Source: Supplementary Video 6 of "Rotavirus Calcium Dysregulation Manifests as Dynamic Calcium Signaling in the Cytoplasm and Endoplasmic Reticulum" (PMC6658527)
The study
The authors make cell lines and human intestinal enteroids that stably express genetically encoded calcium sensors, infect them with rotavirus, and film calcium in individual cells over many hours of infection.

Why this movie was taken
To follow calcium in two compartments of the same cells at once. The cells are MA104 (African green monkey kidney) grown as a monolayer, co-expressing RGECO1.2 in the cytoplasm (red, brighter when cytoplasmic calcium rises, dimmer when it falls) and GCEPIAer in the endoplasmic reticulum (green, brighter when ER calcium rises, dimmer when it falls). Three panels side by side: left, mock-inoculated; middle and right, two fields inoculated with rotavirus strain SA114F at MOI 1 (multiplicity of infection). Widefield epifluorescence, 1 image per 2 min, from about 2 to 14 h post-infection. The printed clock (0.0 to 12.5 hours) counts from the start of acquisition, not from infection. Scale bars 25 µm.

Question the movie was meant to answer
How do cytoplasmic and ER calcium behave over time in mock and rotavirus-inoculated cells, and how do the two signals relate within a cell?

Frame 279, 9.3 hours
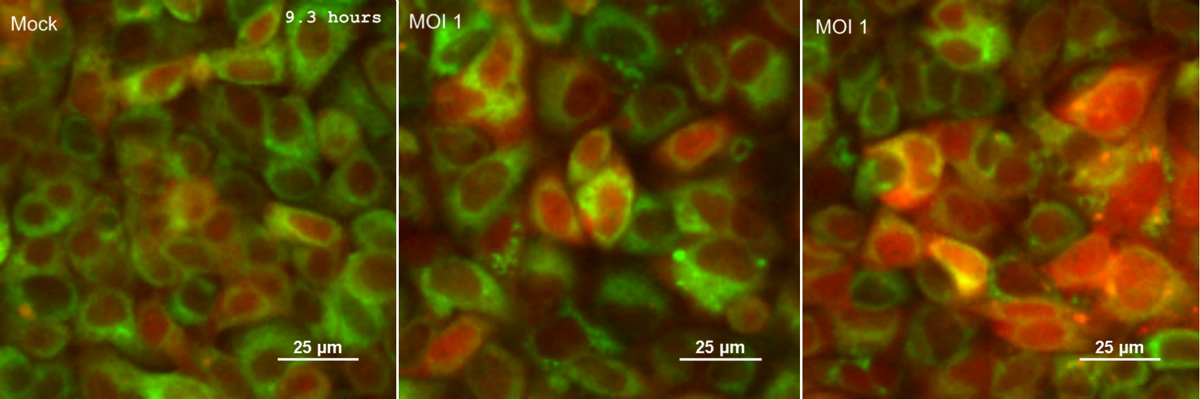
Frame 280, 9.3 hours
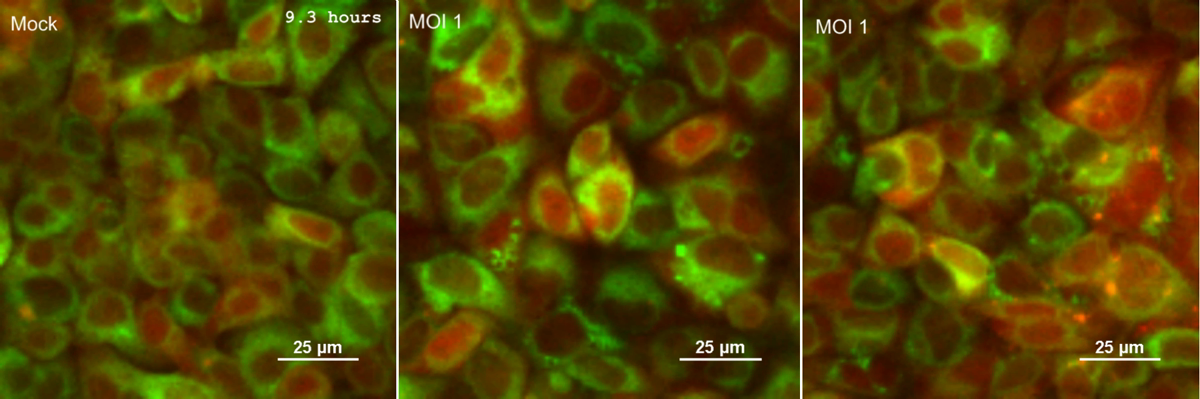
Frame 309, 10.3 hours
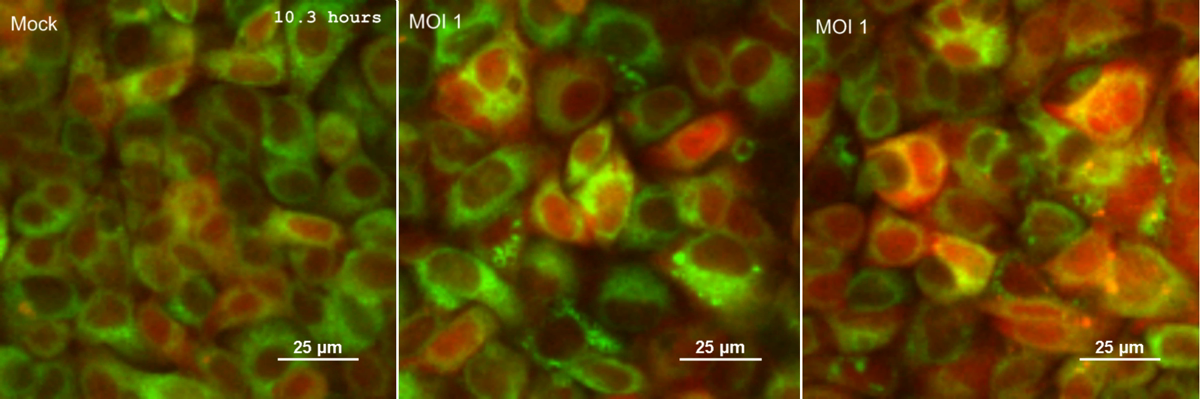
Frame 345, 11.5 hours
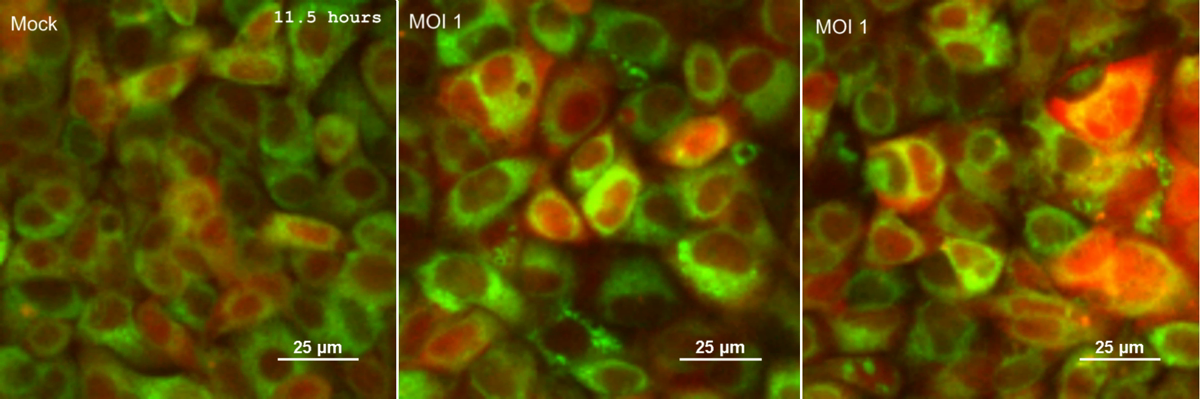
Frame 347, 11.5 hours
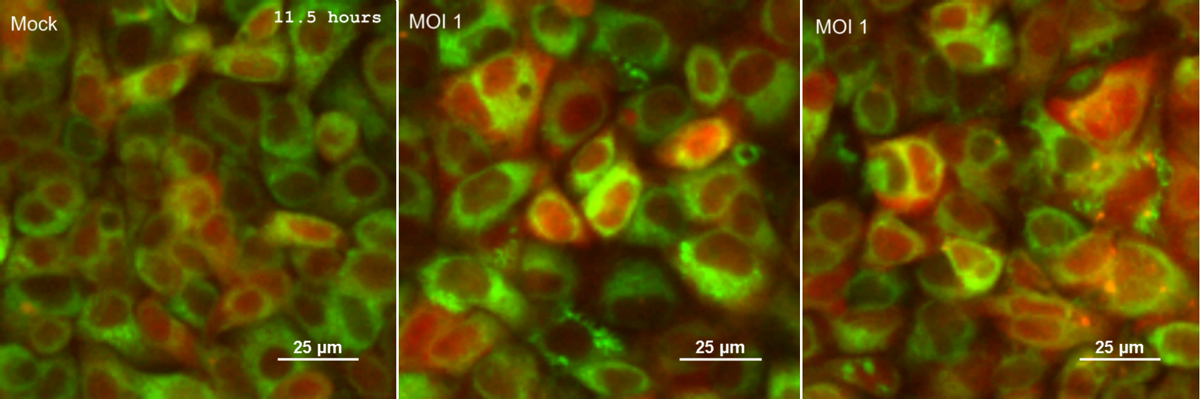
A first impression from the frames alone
The probably infected ring-bearing cell may drop out of shared calcium rises late while its neighbours keep firing. Seen: its nuclear RGECO1.2 clearly brightens with the group at frames 245 and 279. At frames 345, 352 and 357 the upper, lower and right-edge cells brighten strongly while this nucleus stays dark and its visible area shrinks. Inference: advanced infection may make a cell insensitive (empty diffuse store, receptor desensitisation, lost sensor), so the late activity would be carried mainly by less affected cells. Photobleaching, sensor loss or neighbours sliding over the nucleus are alternatives.

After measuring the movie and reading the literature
The ring-bearing cell weakens but keeps joining in
One probably rotavirus-infected cell that seemed to fall silent late in the movie still brightens in the large shared calcium rises, at about half its earlier size; it has weakened compared with three of its four bright neighbours but not the fourth, and the movie cannot show why.

The decisive tests could not be run. There is no infection stain, no agonist or ionomycin end-point and no ratiometric sensor, so why this cell behaves as it does is untested. What follows concerns one cell in one field.

Rotavirus-infected kidney cells show calcium rises that groups of cells share. The first reader saw a cell with ring-shaped ER compartments, probably infected, join the rises at frames 245 and 279 but stay dark at 345, 352 and 357, and suggested that advanced infection makes it insensitive.

It is not dark. It brightens at all three late frames, by 23-33 grey levels against about 49 at frame 245 and 60 at 193. Of eight late events led by its right or upper neighbour it rises above noise in seven, but after subtracting estimated leaked light only four are clearly its own, including the three frames in question. Events led by the upper cell alone drew a response in 2 of 2 cases before frame 300 and 0 of 3 after; part of that zero follows from how the leak was estimated. Complete drop-out is rejected for the large events; loss of the small ones is possible.

Weakening is real in absolute terms: the late rise is 0.43 of the early one, whatever region or baseline is used. Neighbours also shrink when divided by their climbing baselines, the right one from 1.33 to 0.50. Even so, the ring cell's normalised rise relative to the neighbour mean falls from 0.71 to 0.43 over 29 events, and the trend is clearer in the 22 events without near-ceiling neighbours. Taken singly, three of four neighbours agree and the right one does not (0.39 to 0.48); none of the four trends is significant. The mean is also biased by early events that only some neighbours joined.

Three accounts remain: a truly smaller calcium rise in this cell, a shared decline exaggerated by saturated neighbours in the merge, and loss of sensor hidden by incoming haze. The ER channel does not decide between them.

In the infection-reporter movie, infected pixels keep large transients to the end and match reporter-negative pixels at the same clock, although saturation makes this coarse. That speaks against a general late insensitivity.

The source paper plots dual-sensor infected cells spiking to 16 h, identifies the rings as viroplasm membranes, and ascribes late signal loss to lysis. It makes no neighbour comparison in what I read. Two later papers opened in passages describe intercellular waves, without this weakening. What is left as new is a single, modest, unexplained case.

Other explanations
1. Shared decline plus display (about 30%): fractional rises shrink in neighbours too (right 1.33 to 0.50), and their rising, near-ceiling baselines (peaks 240-252) make this cell look dark in the merge. Against: the normalised ratio to the neighbour mean still falls.
2. Loss of working sensor hidden by incoming haze (about 20%). For: nuclear F0 fell from saturation to about 144 by frame 240, the source paper reports sensor loss on lysis, and a middle-panel ring-fragment cell has almost no red signal left. Against: F0 137-152 from frame 240 to 370.
3. Neighbour overlap, focus or shape change (about 8%). For: area shrinks and the right gap moves. Against: same fall at three regions and all shifts.
4. Complete drop-out with only leaked light (about 2%). Against: 11-24 levels remain in four late events after leak subtraction; nuclear profile at 345.

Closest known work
Nearest: PMC6658527 (source; opened in passages). Same: these cells, late spiking, ER depletion, viroplasm rings, late loss of signal by lysis. Left over: a neighbour-matched weakening in one cell.
PMC10790754 (opened in passages): infected MA104 cells signal without IP3 receptors, while waves in surrounding cells need them. Differs: knock-out; no late weakening found in the passages read.
PMC11740935 (opened in passages): NSP4 conductance drives intercellular waves. Differs: nothing on late insensitivity in the passages read.
Search abstracts only, not opened: PMC7891116 (ADP waves reach neighbours), PMC11854656 (infected cells die, local spread), PMC12345184 (enterovirus store depletion).

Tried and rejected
My first draft said that normalising removes the cell-specific fall; the fuller test went against it, so it is withdrawn. My claim of 11 of 11 late responses counted frames; by events it is 7 of 8, or 4 of 8 after leak subtraction. My claim that the cell misses only events the right cell also misses is wrong: at 257 the right cell rises 25 and the ring cell 5. The ER argument against an empty store is dropped: dips at 345 are -16 to -23 near a quiet 2.5th percentile of -18, absent at 357, and confounded at 352 by a panel-wide dip. Middle panel: the ring-fragment cell near (600,348) has almost no sensor left after about frame 150, and a red cell near (610,110), not clearly ring-bearing, falls silent near frame 250 as its baseline falls 85 to 54, about 40 frames before neighbours; this second cell is compatible with either drop-out or sensor loss. The first script failed on an import.

